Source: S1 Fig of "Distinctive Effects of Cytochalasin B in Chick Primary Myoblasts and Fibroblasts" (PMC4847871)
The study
The authors treat primary cultures from pectoral muscle of 11-day chicken embryos, which contain both muscle-forming cells and fibroblasts, with cytochalasin B (CB), an inhibitor of actin polymerization, for short or long periods, and examine cell shape and the cytoskeleton during treatment and after washout.

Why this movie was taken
It follows live cells during the short-term CB treatment (5 µM, in DMSO, in the methods), about 24 h after plating. Single-panel phase contrast, with no fluorescent marker. At the start, the paper describes the myoblasts as thin and elongated and the fibroblasts as flattened; in the related still figure, small white arrows mark fibroblasts, and the white arrows here appear to be the same. The printed clock, read as h:min:s, runs from 00:00:20 to 01:23:20. The text calls the treatment 30 min; how the clock relates to the moment of CB addition is not stated. Scale bar 50 µm.

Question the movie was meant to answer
Does the shape of muscle cells and fibroblasts change during short CB exposure, and if so how, when, and is it alike in the two cell types?

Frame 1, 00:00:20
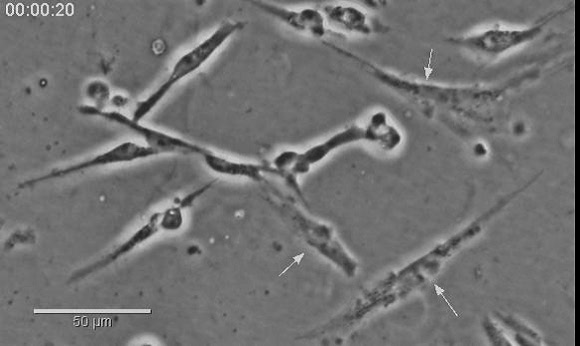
These are two cell types from embryonic chick breast muscle, a day after plating, whose shapes depend on a balance between actomyosin tension, adhesion to the dish, and microtubules and intermediate filaments inside the cell. The myoblasts are slender bipolar spindles with strong phase halos, which indicates thick, narrow bodies. Several touch tip to side in a branching chain, the kind of contact that normally precedes alignment and fusion into myotubes; pre-fusion chains like this are usual in 24-hour chick cultures (PMC8173222), although phase contrast cannot show whether any have fused. The arrowed fibroblasts are generally flatter, with weak halos and granular cytoplasm. One spreads a thin sheet, while the other two are more drawn out, so shape alone does not separate the types perfectly. In other cultured fibroblasts, stress fibres pulling on focal adhesions maintain this kind of spreading.

Cytochalasin B caps the growing barbed ends of actin filaments, so as filaments turn over, the cortex and stress fibres should weaken. The test is which shapes depend on actin, and whether the two cell types fail alike.

At 20 s both types still hold extended shapes, with long tapered processes and no general retraction. Round lobes sit on the chain's free end and on the separate spindle below the chain, and two rounded bodies lie against the far process of the chain's junction cell; one frame cannot separate bulging cell bodies from attached or dying cells. Since the time of drug addition is unknown, this is a reference state rather than a proven untreated one.

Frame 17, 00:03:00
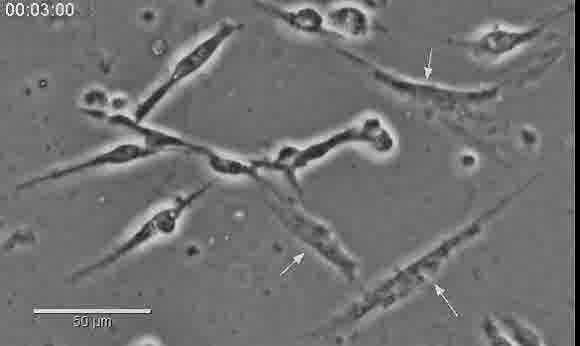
The spread fibroblast is the first cell to give way clearly: its cytoplasm draws off the thin sheet and gathers along the concave edge. That edge darkens and thickens from about 1:40, and by 3:00 it is a narrow band with faint strands beyond it, its tapered right arm also thinning to a trace. Image compression exaggerates the final loss of granules, but the redistribution had already begun. In other cells, cytochalasin weakens the actin network while myosin can still pull on it, so the network tears and contracts into clumps. That would fit this gathering, with the strands probably marking places still adherent. Ordinary retraction of a moving fibroblast could look similar.

The other two arrowed fibroblasts keep their length, so the response is not uniform even within this type. Some myoblasts are already shortening too: the small cell in the chain contracts from about 27 to 20 µm, and the unarrowed spindle-shaped cell near the spread fibroblast bunches around its nucleus. Their processes persist, perhaps held by microtubules. Contraction therefore begins in both types within minutes, although the fibroblast's change is the larger.

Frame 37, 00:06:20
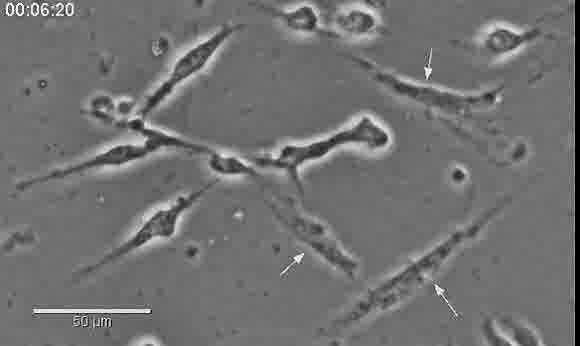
The actomyosin system now seems to be losing tension unevenly, and cells are shortening from their ends rather than collapsing all at once. The spread fibroblast's band thickens and its right end rounds into a knob, while a thin strand still runs from its former sheet, probably held by remaining adhesions. The lower-right fibroblast's outermost tip grows fainter without clear shortening, and the middle one barely changes.

The chain's junction myoblast begins to empty its long far process. The dark cytoplasm draws back toward the branch point and collects in a round knob by 6:20, leaving a much thinner strand beside the two rounded bodies. Residual myosin squeezing or pulling on a weakened cortex could do this while adhesions or microtubules keep the strand extended. The small cell in the chain keeps shortening behind a tapered tail.

The rounded lobes at the chain's free end merge by about 5:00 into one angular wedge, and the bulge on the separate spindle sinks into its outline. Those lobes were therefore probably bulging parts of the cells, perhaps around the nucleus, rather than attached cells. The unarrowed spindle near the spread fibroblast rounds further around its nucleus.

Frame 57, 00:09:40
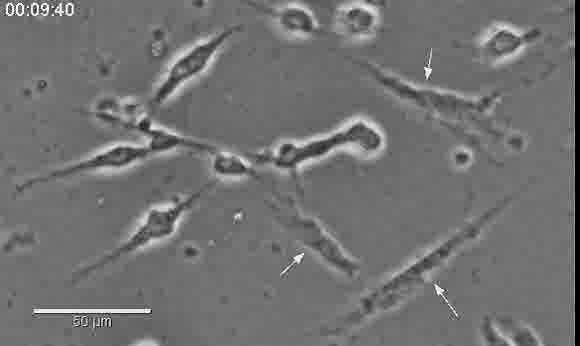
Contraction is now plain in most of the chain's myoblasts: cell bodies thicken and round while most thin processes stay anchored. At the chain's free end, the angular wedge smooths by about 8:00 into a rounded club with a stronger halo, and the other end of that cell swells into a knob as its downward side branch fades. The small cell body in the chain also rounds. The junction cell's knob creeps about 3 µm toward its body, with the emptied strand still visible on the far side of the rounded bodies. The upper spindle shortens, its lower end pulling back and leaving a visible gap at the junction, so tension is probably outlasting some cell-cell or substrate attachments. Residual myosin pulling on a weakened actin network could produce this, with microtubules perhaps holding the remaining processes straight.

The middle fibroblast now responds too, narrowing and gathering toward its lower end while its upper part thins to faint strands. The spread fibroblast narrows further, its end becoming irregular above persistent, probably adherent, strands. The lower-right fibroblast remains long. Both cell types are changing, but myoblasts round locally while fibroblasts mostly narrow.

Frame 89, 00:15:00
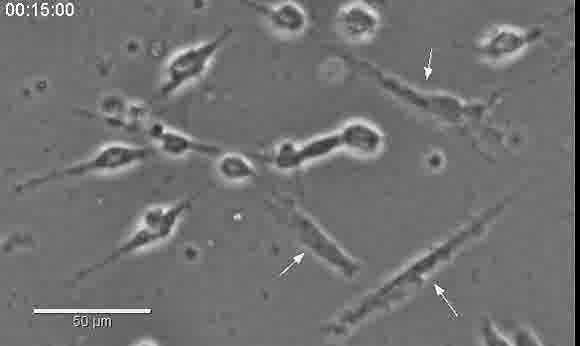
The myoblasts keep gathering cytoplasm into rounded bodies, and this now breaks cell contacts. The chain's free end becomes a ball on a narrower shaft, most clearly after 14:00, while the small cell in the chain is teardrop-shaped by about 12:20. The junction cell's knob and body move about 6 µm along their process, drawing away from the left spindle, and the upper spindle's lower tip retreats further. The strand the junction cell has emptied still reaches past the rounded bodies, so the process resists shortening better than the body does, probably through microtubules and remaining adhesions.

The lower spindle's upper process becomes hard to follow at its thin end, and from about 11:20 the cell carries a round lobe beside its shaft. This may be the body bulging around the nucleus as the cortex gives way on one side. A bleb is less likely because it lasts for minutes: ordinary blebs are thought to retract when an actin cortex re-forms inside them (PMC4632591), a step cytochalasin would hinder, so a persistent bleb is not ruled out.

The spread fibroblast gathers centrally, leaving branched strands at one end, resembling the arborization cytochalasin causes in other fibroblasts. The other two arrowed fibroblasts narrow slightly but stay long, and none rounds up.

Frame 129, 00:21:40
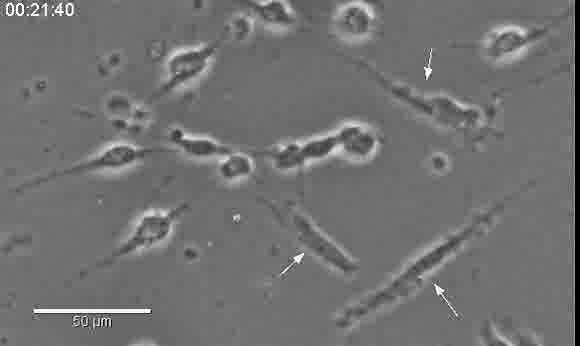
The myoblasts keep pulling inward along their own processes, so anchored shafts now act as tracks for moving cell bodies. The junction cell's knob slides about 9 µm toward the small cell, and its body moves with it as the process ahead shortens. This is a little faster than before, about 1.3 µm per minute. The strand behind still reaches beyond the rounded bodies, so the knob is cytoplasm collected at the base of an extended process rather than a free end being towed. The rounded bodies also creep a few micrometres the same way, which suggests that they are attached to this strand. Residual myosin pulling against the remaining attachment could do this. The neighbouring left spindle barely shortens, and its thin process stays straight, consistent with microtubule support.

The lower spindle's side lobe becomes part of a rounder body by about 20:20, which favours a bulging cell body around the nucleus. The ball at the chain's free end becomes two-lobed from about 18:20, suggesting that its surface is still unevenly constrained.

The spread fibroblast thickens centrally while its branched strands become faint and patchy, which may be partly falling image contrast. The lower-right fibroblast retracts slightly at its lower end and the middle one narrows a little, but both remain elongated.

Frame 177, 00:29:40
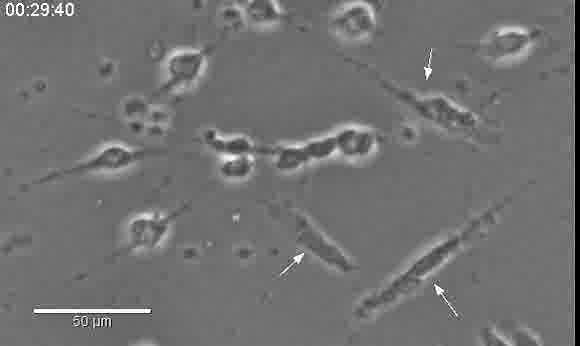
The myoblasts continue to collapse inward, and the lower spindle's body now loses most of its spindle shape. Between about 23:00 and 25:40 it rounds into a lobed, granular ball. Its upper process stays straight; its lower process fades until only a small dark remnant at the old tip is clear, but contrast has fallen across the whole field, so this does not show that the process has withdrawn. Residual myosin tension on a weakened cortex could round the body while adhesions still hold the ends.

The junction cell's hauling speeds up: its knob moves about 14 µm and its body about 12 µm, near 2 µm per minute. The body comes to lie beside the small cell, which flattens slightly where they meet but stays put. The track is therefore the process toward the free-end cell. The rounded bodies on the strand behind move about 6 µm the same way. Shortening of the process could haul the body; no fusion is visible.

The left spindle's body hardly changes. The lower-right fibroblast's lower end retracts by about 9 µm and the spread fibroblast becomes more compact, but all three arrowed cells remain elongated.

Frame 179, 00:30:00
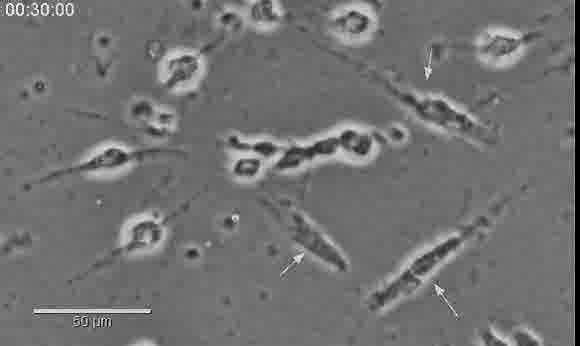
The cells have moved on further than 20 s allows, so the recording probably restarts here after a pause of several minutes. The junction cell's body and knob lie 10-12 µm nearer the free-end cell; at the preceding 2 µm per minute that is about five minutes of travel. The small cell has shifted about 5 µm the same way, so the two may be attached, and the lower-right fibroblast's lower end is about 5 µm further in. Loose bodies are displaced and every cell regains contrast that had been fading, which points to refocusing. A fluid exchange during the pause is possible, but nothing shows one.

The clearer picture shows that the lower spindle keeps its bipolar skeleton: a thin, continuous process runs from its rounded body to near its old lower tip. Rounding of the body without loss of the process supports separate mechanics, with microtubules the probable support. The spread fibroblast's branched strands are continuous too. All three arrowed fibroblasts remain elongated.

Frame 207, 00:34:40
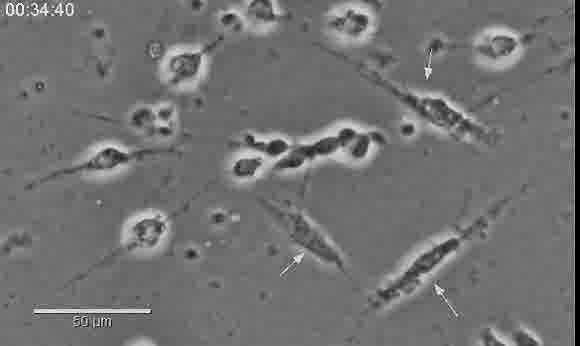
The myoblasts are still contracting, but the hauling slows as the cells become compact. The body at the chain's junction rounds into a smooth, dark ball and slides about 5 µm toward the free-end cell, roughly two thirds of it before 32:20. Its knob follows by about 7 µm, so the neck between them shortens. This could mean myosin is running out of slack to take up, or that the ball is meeting the free-end cell's shaft; no fusion is visible. The small cell stays put while the ball slides past it, which weakens my suggestion that the two are attached.

The lower spindle's body rounds a little more, yet both its thin processes stay straight, and the left spindle hardly changes, consistent with microtubule support. The middle fibroblast's lower end tapers into a finer tip, probably a retraction fibre held by a remaining adhesion. All three arrowed fibroblasts stay elongated. No cell re-spreads a sheet, so nothing yet suggests actin recovery.

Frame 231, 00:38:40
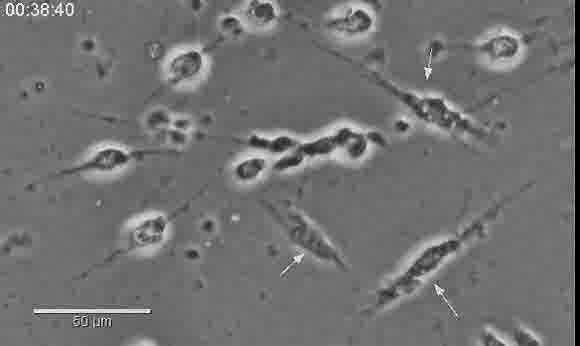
The hauling of the chain's junction myoblast is slowing: its ball advances only about 2 µm and its knob about 3 µm, so the neck between them shortens and fills into one short, aligned body against the free-end cell's shaft. No membrane merging can be judged here.

The thin strand behind the knob, left when this cell emptied its far process, is again traceable to the rounded bodies near the left spindle. Those bodies have moved several micrometres further along it, toward the knob, so they are probably attached to the strand and carried with its surface or contents. That fits cytoplasm drawn in by residual myosin or cortical tension while the process persists, perhaps on microtubules.

The lower and left spindles keep both processes. The lower-right fibroblast's cytoplasm withdraws roughly 4 µm from its lower end, leaving a thin tail that suggests a remaining adhesion, and the spread fibroblast becomes slightly lumpier. All three arrowed cells stay elongated, and no sheet re-forms, so nothing yet suggests actin recovery.

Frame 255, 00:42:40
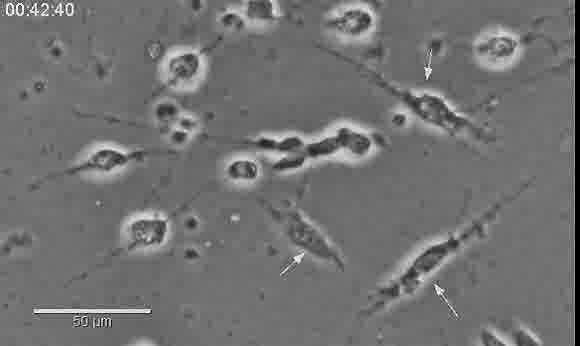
The chain's junction myoblast is still drawing cytoplasm along a process that stays extended. Its knob and ball move about 3 µm toward the free-end cell, while the thin strand behind them can be traced past the rounded bodies, to roughly 75 µm. That supports cytoplasm sliding along an anchored, probably microtubule-backed process.

The lower spindle repeats this locally. The thick base of its upper process empties into the body by about 40:00, leaving a fine thread, while the body becomes broader and squarer, its outline still shifting. Residual myosin squeezing a weakened cortex would fit.

The small cell rounds, turns and shifts about 3 µm away from the free-end cell, widening the gap between them. It probably lost a tether or was pulled by its own remaining attachment, though passive drift is possible.

The spread fibroblast thickens around its centre and the middle one's lower tip shortens by about 2 µm, but all three arrowed cells stay elongated. No sheet re-forms.

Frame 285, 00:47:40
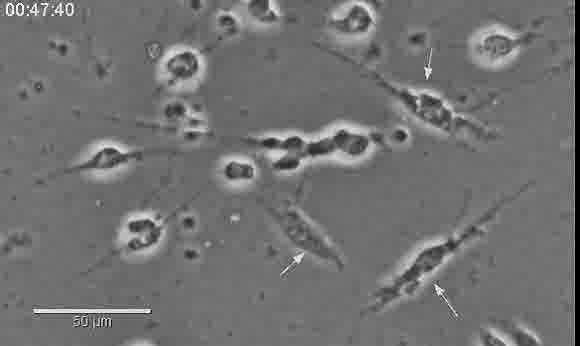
The myoblasts' large-scale hauling has nearly stalled, and the remaining force now mostly reshapes compact bodies. The junction myoblast's ball barely advances and its knob gains only 1-2 µm, while the free-end cell's tail beside it shortens into a bead joined to the shaft by a narrower neck.

The lower spindle changes most: from about 44:20 its square body develops a side indentation, which deepens until two dark lobes flank it by 47:40. Patchy residual actomyosin probably tightens one part of the cortex while weak parts bulge. Internal rearrangement around the nucleus could look similar, and nothing shows division. The small cell also becomes squarer with a slight waist. Both the lower spindle's processes remain, and the strand behind the knob again appears to run past the loose bodies, favouring support independent of the body cortex, probably microtubules.

The spread fibroblast rounds further around its centre and thins toward its branched end. The other two arrowed fibroblasts hardly change, and no sheet re-forms.

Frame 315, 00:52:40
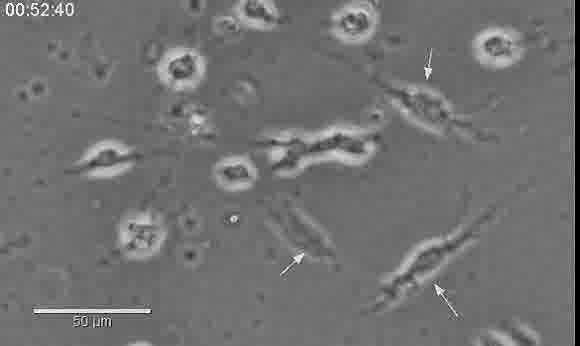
The junction myoblast's ball and knob now hold their places against the free-end cell, yet cytoplasm is still travelling inward behind them. From about 48:20 a dark bead on its strand emerges from among the rounded bodies and moves roughly 8 µm toward the knob by 52:20. It is probably leftover cytoplasm of the emptied far process. Contraction of the bodies may be nearly balanced by adhesions, but transfer along the process has not stopped. A weak cortex lets membrane tension gather cytoplasm into beads, so this need not be myosin alone.

The lower spindle's lower process gives way by about 10 µm between 47:40 and 50:00, leaving a short stub with a dark end, probably after its outer adhesion released. The notch in its body narrows after 50:00 and is filled by 52:20, when the two lobes have rejoined. That reversal argues against division, and better fits a weak cortex whose tight and loose patches shift, or rearrangement around the nucleus.

At 52:40 halos and outlines change in every cell at once, which points to a focus shift, so the thinner processes there are not evidence of retraction or re-spreading. The left spindle and small cell barely change, and the three arrowed fibroblasts stay elongated.

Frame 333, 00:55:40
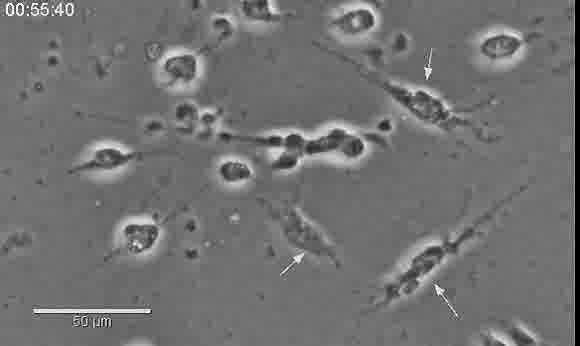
The junction myoblast is still clearing its far process, while most other cells hold their contracted shapes. Its dark bead moves about 7 µm further along the strand toward the knob, whereas ball and knob stay put against the free-end cell. Inward transfer along the process thus continues at about 2 µm per minute after the body itself has stopped, perhaps by residual contraction or by tension in a membrane with little cortex beneath it.

Outlines recover in every cell by 53:00, within 20 s, confirming that the change at 52:40 was focus, not retraction. The left spindle's body and the small cell barely move. The lower spindle's lobed body tightens into a smaller, roughly triangular one; its upper process persists and its lower one remains as a short stub, which suits a patchy, weakened cortex.

The spread fibroblast's slender arm opposite its branched end, present before the focus change, returns unchanged, and its branches also remain partly continuous. This cell is a contracted body with slender arms, resembling cytochalasin arborization elsewhere, where microtubules can support the arms. The middle fibroblast's clearer granular body is not convincing re-spreading, and no broad sheet re-forms.

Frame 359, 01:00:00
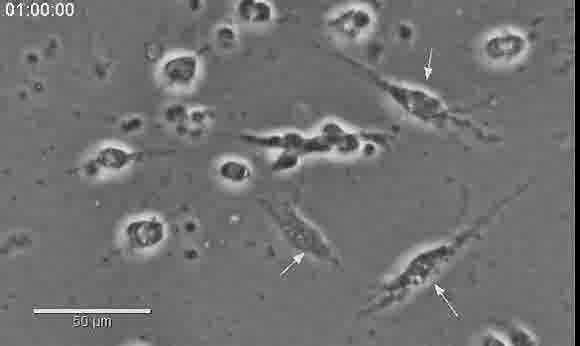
The junction myoblast draws the last thick part of its far process into its body. The bead creeps about 10 µm toward the knob, while knob and ball stay put, and by 1:00:00 it has joined them as a short taper. The thin strand behind can hardly be traced there, but it had already lost most of its contents, so fading does not show that it has let go. The rounded bodies stop following and begin to drift back, so whatever carried them along the strand has probably released them.

The lower spindle rounds into a broader ball, with a short lower stub and a shorter visible upper process. Residual tension may be outlasting its adhesions there, or microtubule support may be failing. The left spindle keeps a short outer taper, with a loose body lying against its base at 1:00:00.

The free-end cell bulges at its upper lobe from about 59:20, suggesting a weak cortex. Several outlines and loose bodies jump at 1:00:00, as if recording had paused again, though more briefly than at 30:00, so exact timing is uncertain.

The arrowed fibroblasts remain elongated. The spread and lower-right ones look smoother and narrower, but none rounds up or re-forms a sheet, so the two types still diverge.

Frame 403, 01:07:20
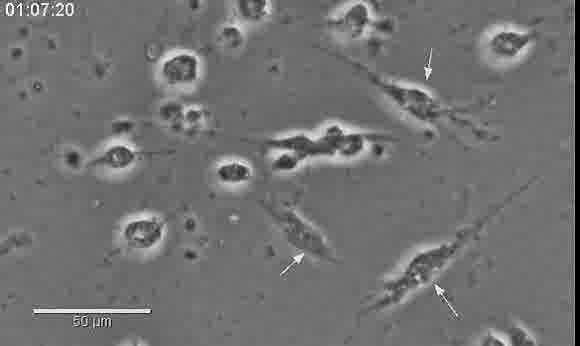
The junction myoblast is still drawing cytoplasm along its extended process. The swollen taper behind its knob withdraws another 10 µm or so, a little faster after 1:04, and merges with the knob into one angular wedge. The strand behind the taper is traceable again toward the rounded bodies: its contents are leaving faster than the process itself. Residual myosin tension or membrane tension with an anchored, perhaps microtubule-backed strand would fit. The rounded bodies sway back and forth rather than follow, so they are no longer being carried.

The loose body against the left spindle separates by 1:01:00. That cell's body is now rounder, and its outer taper has drawn in several micrometres, while a short end of it and the fine inner process persist. The free-end cell's upper bulge shrinks gradually, possibly as pressure or local tension redistributes within its weakened cortex.

The spread fibroblast narrows slightly and becomes more irregular but keeps its slender arms; the other two arrowed cells stay elongated. No sheet re-forms, so recovery is not evident.

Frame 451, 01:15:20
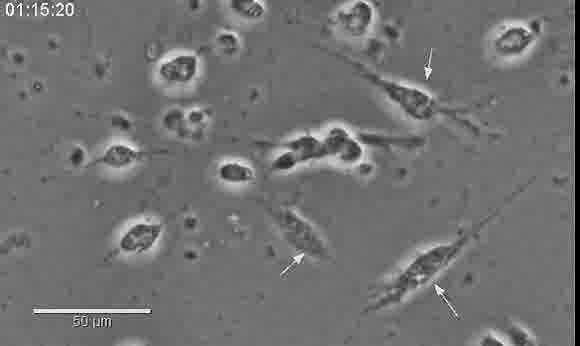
The junction myoblast's strand is still conducting material inward: a small bead leaves the rounded bodies and runs about 20 µm along it toward the cell, near 3 µm per minute, and a fainter one follows from about 1:12. The strand therefore remains a continuous, anchored path. Such beads could be leftover cytoplasm gathered by tension in a tube with a weak cortex, and their pace matches the earlier bead. The cell's wedge draws in several micrometres more and rounds.

The free-end myoblast's short process away from the chain darkens and fades but does not convincingly grow. A separate rounded body appears near the spread fibroblast at about 1:12:40, with a clear gap between it and the process tip, then drifts over and lies end to end with the tip by 1:15:20. The longer outline is therefore mainly overlap, and gives no evidence of actin-independent extension or actin recovery.

The same cell's upper bulge swells again, so its shrinkage was reversible, as expected of a weak, shifting cortex. The lower spindle becomes oval, with its short lower stub still present. The spread fibroblast smooths into a teardrop with slender arms. All three arrowed cells stay elongated without a new sheet.

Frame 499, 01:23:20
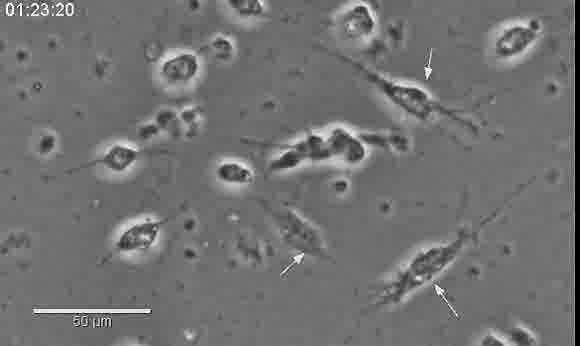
Two myoblasts regain a sharper bipolar outline, but no cell rebuilds its starting shape. The left spindle's body tightens into a diamond while its outer process becomes traceable for about 16 µm, from about 1:19:20 as a loose body moves aside, so uncovering is as likely as growth. The lower spindle narrows between its upper process and its short lower stub, probably because a still-plastic cortex is pulled along surviving, perhaps microtubule-backed, supports.

The rounded body at the tip of the free-end cell's process separates again in outline and moves about 7 µm nearer the cell, so it is a neighbour lying on or beside the process rather than part of it. On the junction cell's strand, the second small bead reaches the wedge by about 1:20, and the strand remains traceable only near the cell at the end, so its far part may have let go or become too thin to see.

The spread fibroblast narrows but keeps its arms, the lower-right one becomes lumpier and the middle one hardly changes. By the end, both types have contracted, but unequally: myoblast bodies mostly round while thin processes persist or shorten late, whereas the arrowed fibroblasts narrow or arborize without rounding. No broad sheet returns, so actin recovery is not evident.

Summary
Extended cell shape reflects actomyosin tension balanced against adhesions and internal supports. Cytochalasin B should weaken the actin network while residual myosin pulls on it; neither actin, myosin nor microtubules are visible here. The spread fibroblast reacts first, drawing its sheet into a band by 3:00 and leaving branched arms by 15:00. Myoblasts start within minutes too: the small chain cell shortens from 27 to 20 µm by 3:00, and by 6:20 the junction cell is emptying its far process. Bodies become compact over the next half hour, breaking several contacts. The junction cell's body moves along a persistent process, speeding up from about 1 to 2 µm per minute by 29:40, until it lies against the free-end cell near 40 min, with no visible fusion. Beads of material keep running in along its strand until about 1:20. The lower spindle rounds at about 23:00–25:40 and loses roughly 10 µm of its lower process at 47:40–50:00. At 1:23:20 no broad sheet has returned. Cells jump at 30:00 by about five minutes' worth of travel, so the recording probably paused there, and perhaps briefly at 1:00:00; the change at 52:40 is focus.

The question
The movie answers partly. Both types change shape, but differently. Most myoblasts go from thin spindles to round or oval bodies with thin processes (0:20, 15:00, 38:40); the free-end cell instead stays elongated and lobed. The arrowed fibroblasts narrow, shorten or arborize without rounding; the spread one changes fastest, while the others respond gradually and remain elongated (15:00, 55:40, 1:23:20). Most of the change falls within about 40 min on the clock, which probably leaves out a few minutes. In this study's recovery movie, after 72 h of drug, fibroblasts flatten into broad sheets within about 15 min while myogenic cells stay round; nothing like that happens here, so the drug was probably still acting, although washout cannot be excluded. Weaker attachment of chick myoblasts than fibroblasts to the dish (PMC8173222) may help explain the difference. Delay after the drug is unknown because the addition time is not stated. With few cells, no untreated or DMSO control and no cell-type marker, the movie cannot prove cause or a general cell-type difference.

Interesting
1. The junction myoblast empties its far process from about 5:00, slides its body while the strand stays extended, and later passes beads inward at 2–3 µm per minute, after its body has stalled. Rounded bodies on the strand travel about 30 µm the same way by 48 min. Myosin may pull cytoplasm along a microtubule-backed process, or membrane tension may gather it into beads where the cortex is weak. The movement is well supported, the mechanism is not. Test with blebbistatin or nocodazole alongside CB, and live tubulin and membrane labelling.

2. The lower spindle's body indents at 44:20–47:40 and refills by about 52:20, and the free-end cell's bulge shrinks and swells again. Patchy residual actomyosin could keep remodelling the cortex; nuclear movement is an alternative. I am moderately sure of the reversals. Test with live F-actin, myosin and nuclear markers, with and without blebbistatin.

3. Neighbouring myoblasts respond at different times: the small cell shortens by 3:00, yet the left spindle stays long at 38:40, when the lower and upper spindles are round. Adhesion strength, actin turnover or differentiation stage could set sensitivity. The difference is clear, but numbers are small. Track many cells, then stain for vinculin, desmin and myogenin. CB also binds the glucose transporter GLUT1 (PMC5055036), so compare latrunculin.

